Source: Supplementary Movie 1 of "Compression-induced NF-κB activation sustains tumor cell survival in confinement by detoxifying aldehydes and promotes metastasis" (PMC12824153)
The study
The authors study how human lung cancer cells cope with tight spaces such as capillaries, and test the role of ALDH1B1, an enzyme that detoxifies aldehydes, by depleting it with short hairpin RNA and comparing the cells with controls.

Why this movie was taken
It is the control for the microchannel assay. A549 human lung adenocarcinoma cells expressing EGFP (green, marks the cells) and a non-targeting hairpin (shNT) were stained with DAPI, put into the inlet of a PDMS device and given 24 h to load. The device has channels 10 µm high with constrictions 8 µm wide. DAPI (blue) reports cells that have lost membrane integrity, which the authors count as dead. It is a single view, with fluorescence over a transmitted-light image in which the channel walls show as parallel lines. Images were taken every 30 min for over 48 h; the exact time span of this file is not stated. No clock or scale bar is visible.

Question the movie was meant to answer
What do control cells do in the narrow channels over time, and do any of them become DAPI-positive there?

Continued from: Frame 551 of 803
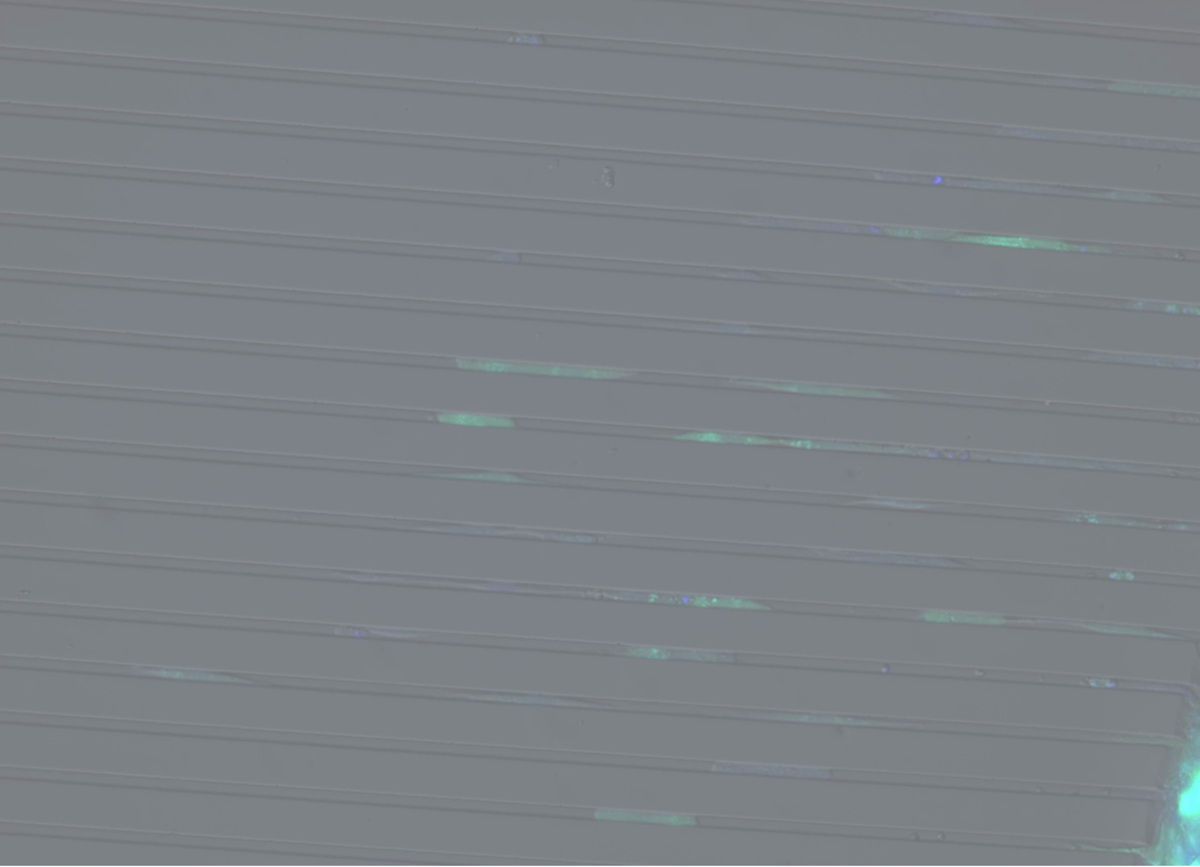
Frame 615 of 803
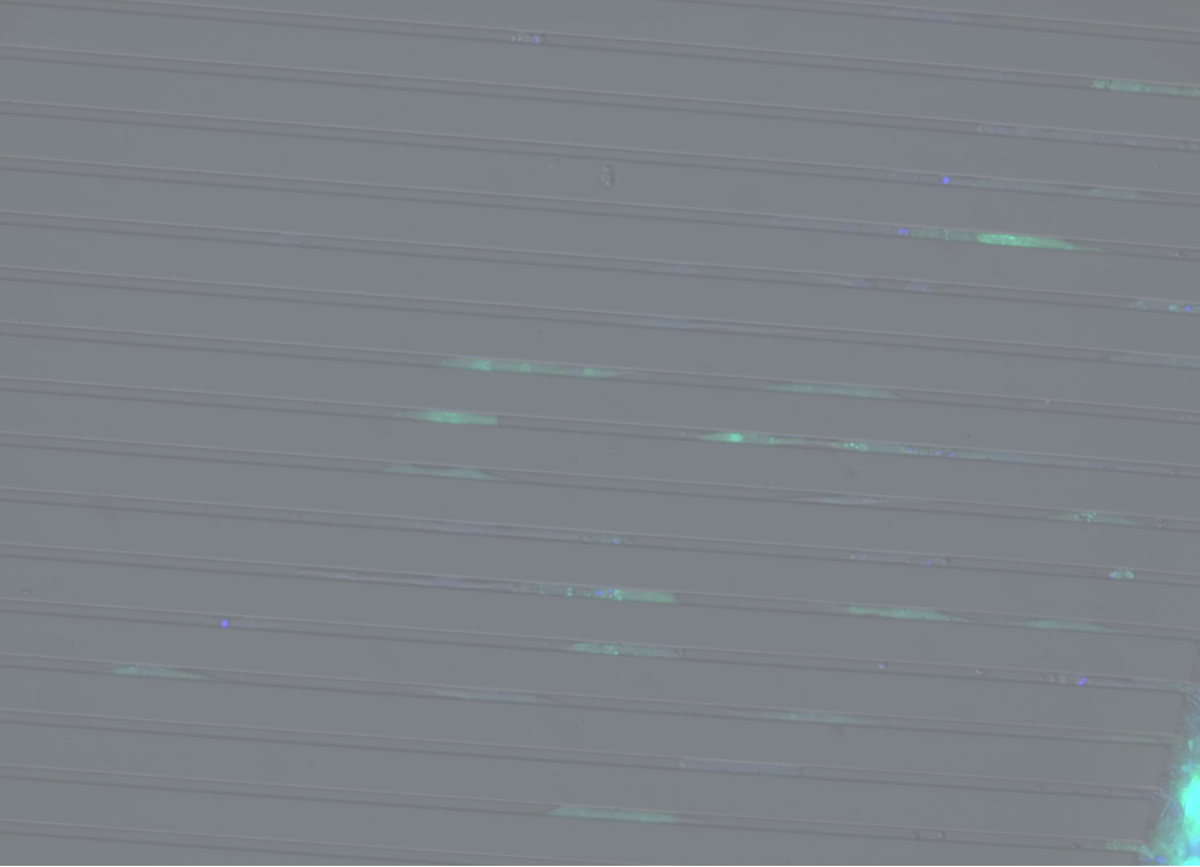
Several confined control cells now show membrane failure, while another divides. Near the inlet in a lower channel, the compact, grainy clump loses its EGFP within about one image as its DAPI-positive nucleus brightens sharply. EGFP leaving as DAPI enters fits plasma membrane rupture in a cell already dying, as in secondary necrosis. One channel up, two compact, grainy cells carry condensed DAPI-positive nuclei: the deeper one slides back toward the inlet and then stops, and the other separates from a dim neighbour.

In an upper channel, a dim spindle shortens, its faint nucleus forms a bar near frame 601, and two daughters then part, one heading inward. The other keeps small specks that lay in the parent, so a cell carrying such material can still divide.

Deeper in the clump's channel, the sharp DAPI-positive body keeps travelling inward with a dim spindle at its back, which fits a living cell pushing a corpse. Ahead of the bead-pushing cell, the dead nucleus splits into two fragments.

The leader barely moves. Its follower resolves into two bodies as the rear one backs toward the inlet with EGFP-bright specks. The strongly EGFP-positive cell pulls in its ends. At the inlet, the lowest channel's thin process becomes shorter and thicker.

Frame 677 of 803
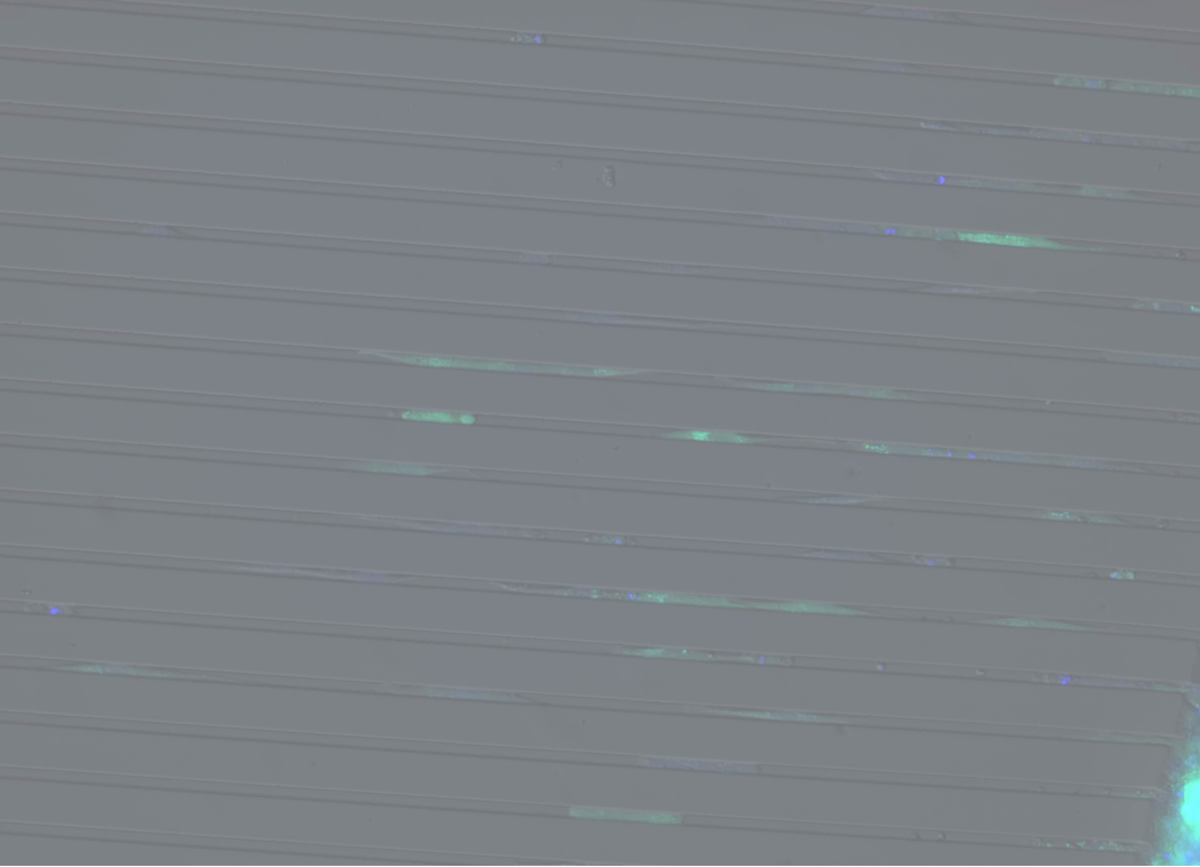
The control cells keep migrating under confinement, and two neighbours now turn back. The bead-pushing EGFP-positive cell stops and shifts toward the inlet, stretching a tapered end back toward the cell advancing behind it. The dim cell ahead backs up in step, with beads and dead nuclear fragments between them, so it could be pushing them; attachment or uptake is possible but not needed.

In the next channel, another EGFP-positive cell also retreats. A dimmer body at its inlet side draws apart, becomes compact and grainy, and its nucleus condenses into a sharp DAPI-positive bar as it is displaced ahead of the retreating cell. This is probably a dying neighbour being shoved, not carried debris.

The leader abruptly compacts and keeps a rounded knob at its rear, perhaps a bleb or a retracted tail. The knob gains a DAPI-like tint that its body lacks, while the body stays motile. The deepest DAPI-positive body still travels inward ahead of its spindle. The two dead cells one channel above the ruptured clump's stay almost in place, and the ruptured nucleus edges inward ahead of a dim cell. At the inlet, the process in the lowest channel becomes a cell body that enters and breaks into granular EGFP-positive pieces.

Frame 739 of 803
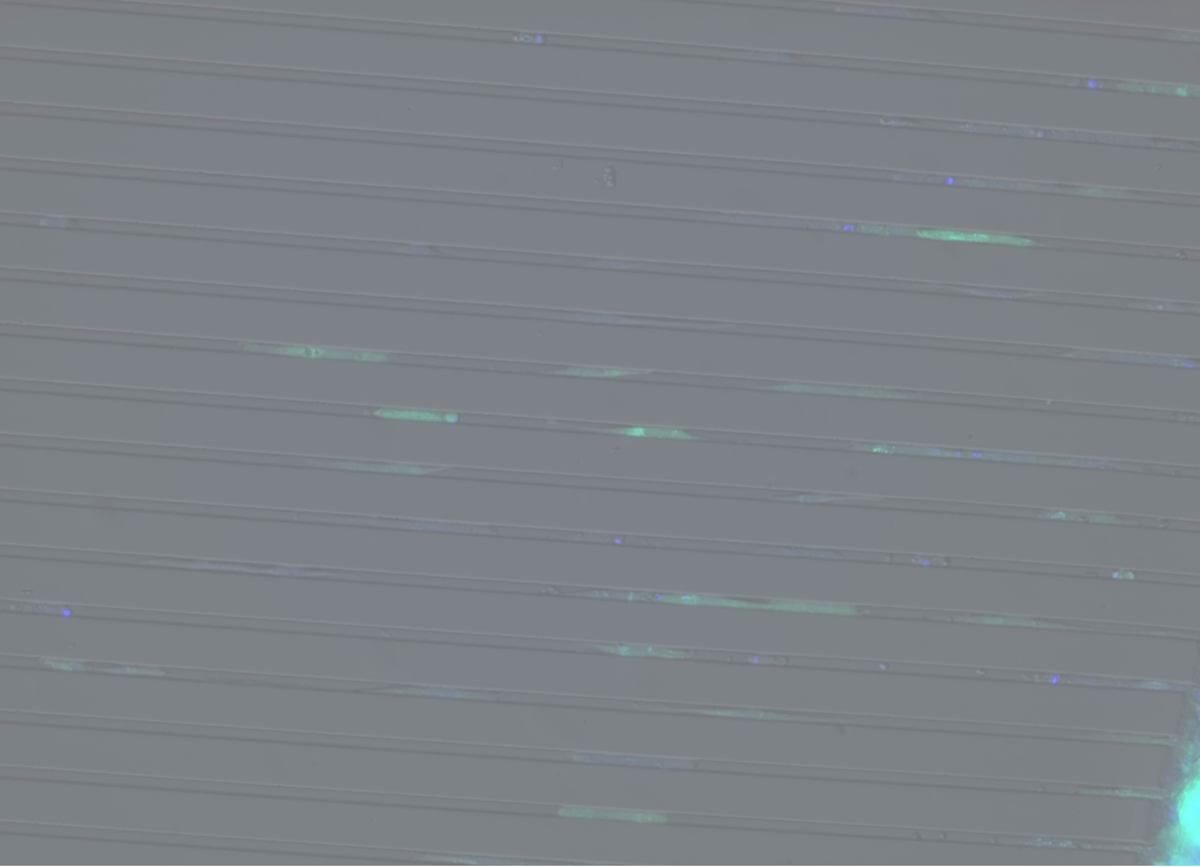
An upper channel near the inlet gives the clearest death of an EGFP-positive control cell. Its nucleus is already visible as a faint oval; the cell stops, then EGFP around the nucleus largely vanishes while the nucleus becomes round and brightly DAPI-positive in place. EGFP leaving as DAPI enters points to plasma membrane rupture. A lower-channel cell that had long been grainy, DAPI-positive and still ruptures too, losing its remaining EGFP while the nucleus stays put, so condensation came well before leakage. The dying cell shoved aside by its retreating neighbour also stays put with its DAPI-positive bar.

Most other cells stay motile, and the deepest EGFP-positive cell divides: it shortens, a faint DAPI-positive bar forms near frame 727, and two EGFP-positive daughters separate along the channel. In the leader's neighbouring channel, the long EGFP-positive pair parts and its front cell surges inward. The leader creeps deeper with its knob still attached, so that compaction was not fatal. The bead-bearing material and its EGFP-positive cell shift further toward the inlet, with the dim cell ahead still backing up.

The deepest DAPI-positive body stops and drifts back once the dim cell that followed it squeezes past and sits ahead of it. This supports that cell as its driver. At the inlet, an EGFP-positive strand enters another channel mouth.

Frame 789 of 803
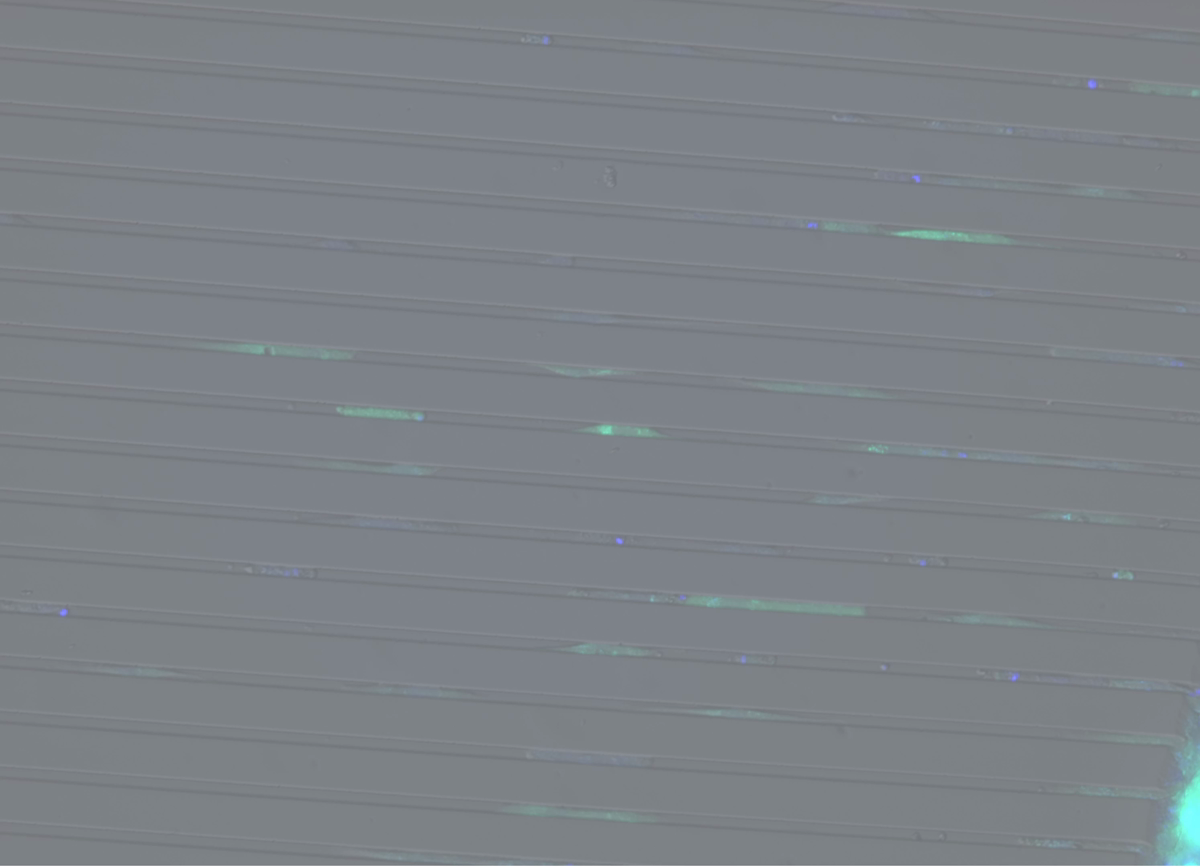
The control cells are still migrating near the end of the record, yet one more dies in full view. Deep in the beads' channel, a long dim spindle crawling ahead with a smooth, faint nucleus abruptly collapses by frame 751 into a short, grainy body, stops, and then shows two bright DAPI-positive nuclear pieces. The order, contraction before bright DAPI, fits apoptosis followed by membrane leakage, though no caspase reporter confirms it.

The leader moves deeper, its knob trailing with a DAPI-like tint, and its follower advances too. One daughter of the recent division crawls out of view, while the other re-elongates. In a lower channel, one EGFP-positive cell extends a thin front, probably before its rear releases. The bead-pushing cell backs further until it and its neighbour form one EGFP-positive stretch; contact or overlap is likelier than fusion.

Two upper-channel DAPI-positive spots sit still, then move inward with dim cells beside them, which favours displaced remains. The ruptured nucleus near the inlet in a lower channel also jumps inward as a dim cell behind it advances. By contrast, the round upper-channel nucleus near the inlet stays put, with little EGFP left around it, as a corpse without a pusher would. Strands lengthen at the inlet, so entry continues.

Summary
Control A549 cells enter capillary-width channels by elongating, then crawl on for most of the movie, probably using actin protrusion and myosin-driven rear retraction. The file holds 64 distinct images, each repeated for about 12 frames; at the stated 30 min per image they span about 32 h, less than the 48 h described, so hours remain uncertain.

At frame 1, cells mostly sit near the inlet. By frame 277, several have moved much deeper while the leader backs up, one of several reversals. Neighbours moving at different speeds, sometimes in opposite directions within one channel, argue against flow as the driver. Cells also divide in the channels: nuclei condense into a bar and split along the channel axis near frames 339, 601 and 727, and another nucleus splits near frame 539.

Bright DAPI-positive spots in the channels rise from none at frame 1 to one at frame 277 and about 15 at frame 789, some of them fragments of one nucleus. Most appear after frame 400. New cells are still entering at the end.

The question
Yes: control cells migrate persistently with pauses and reversals (frames 1, 277, 501 and 789), and some become DAPI-positive there. In the clearest cases, a moving cell stops, shortens and turns grainy, and its nucleus then brightens: the uppermost dim cell (frames 489 to 551), a lower-channel cell (551 to 589) and a deep spindle (739 to 765). Three EGFP-positive cells lose their EGFP as DAPI rises (near frames 589, 701 and 739), which fits membrane rupture. Many bright spots nearly span the channel, as a condensed nucleus would; smaller ones could be fragments or debris.

Faint nuclear tint is different. Dividing and migrating cells have it, so it should not count as death. In a companion view of ALDH1B1-depleted cells, bright spots appear earlier (six against two near frame 401) but reach a similar number, 16, by frame 789. One view each, with unequal cell numbers, cannot settle the enzyme's role.

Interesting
First, living cells seem to push corpses. A DAPI-positive body travels inward ahead of a dim spindle (frames 515 to 677), then stops once that cell squeezes past (around 701). The pattern is clear, the pushing an inference. Position at a fixed time would misplace such deaths, and debris can also travel with cells. Membrane labels and confocal imaging would separate pushing from uptake.

Second, death often looks two-step. One grainy clump keeps its EGFP from frame 227 to 577, roughly 14 h at 30 min per image, before EGFP leaves and DAPI jumps; another takes about half as long. This fits apoptosis followed by secondary necrosis, but no caspase reporter shows it. If so, DAPI marks death late. A caspase-3 sensor with inhibitor controls would test it.

Third, the leader reverses more than once without an obvious obstacle (frames 277 and 451). Its polarity may be unstable under confinement; the reversals are clear, the cause a guess. Live actin and myosin reporters, with myosin or Rac inhibition, would test it.

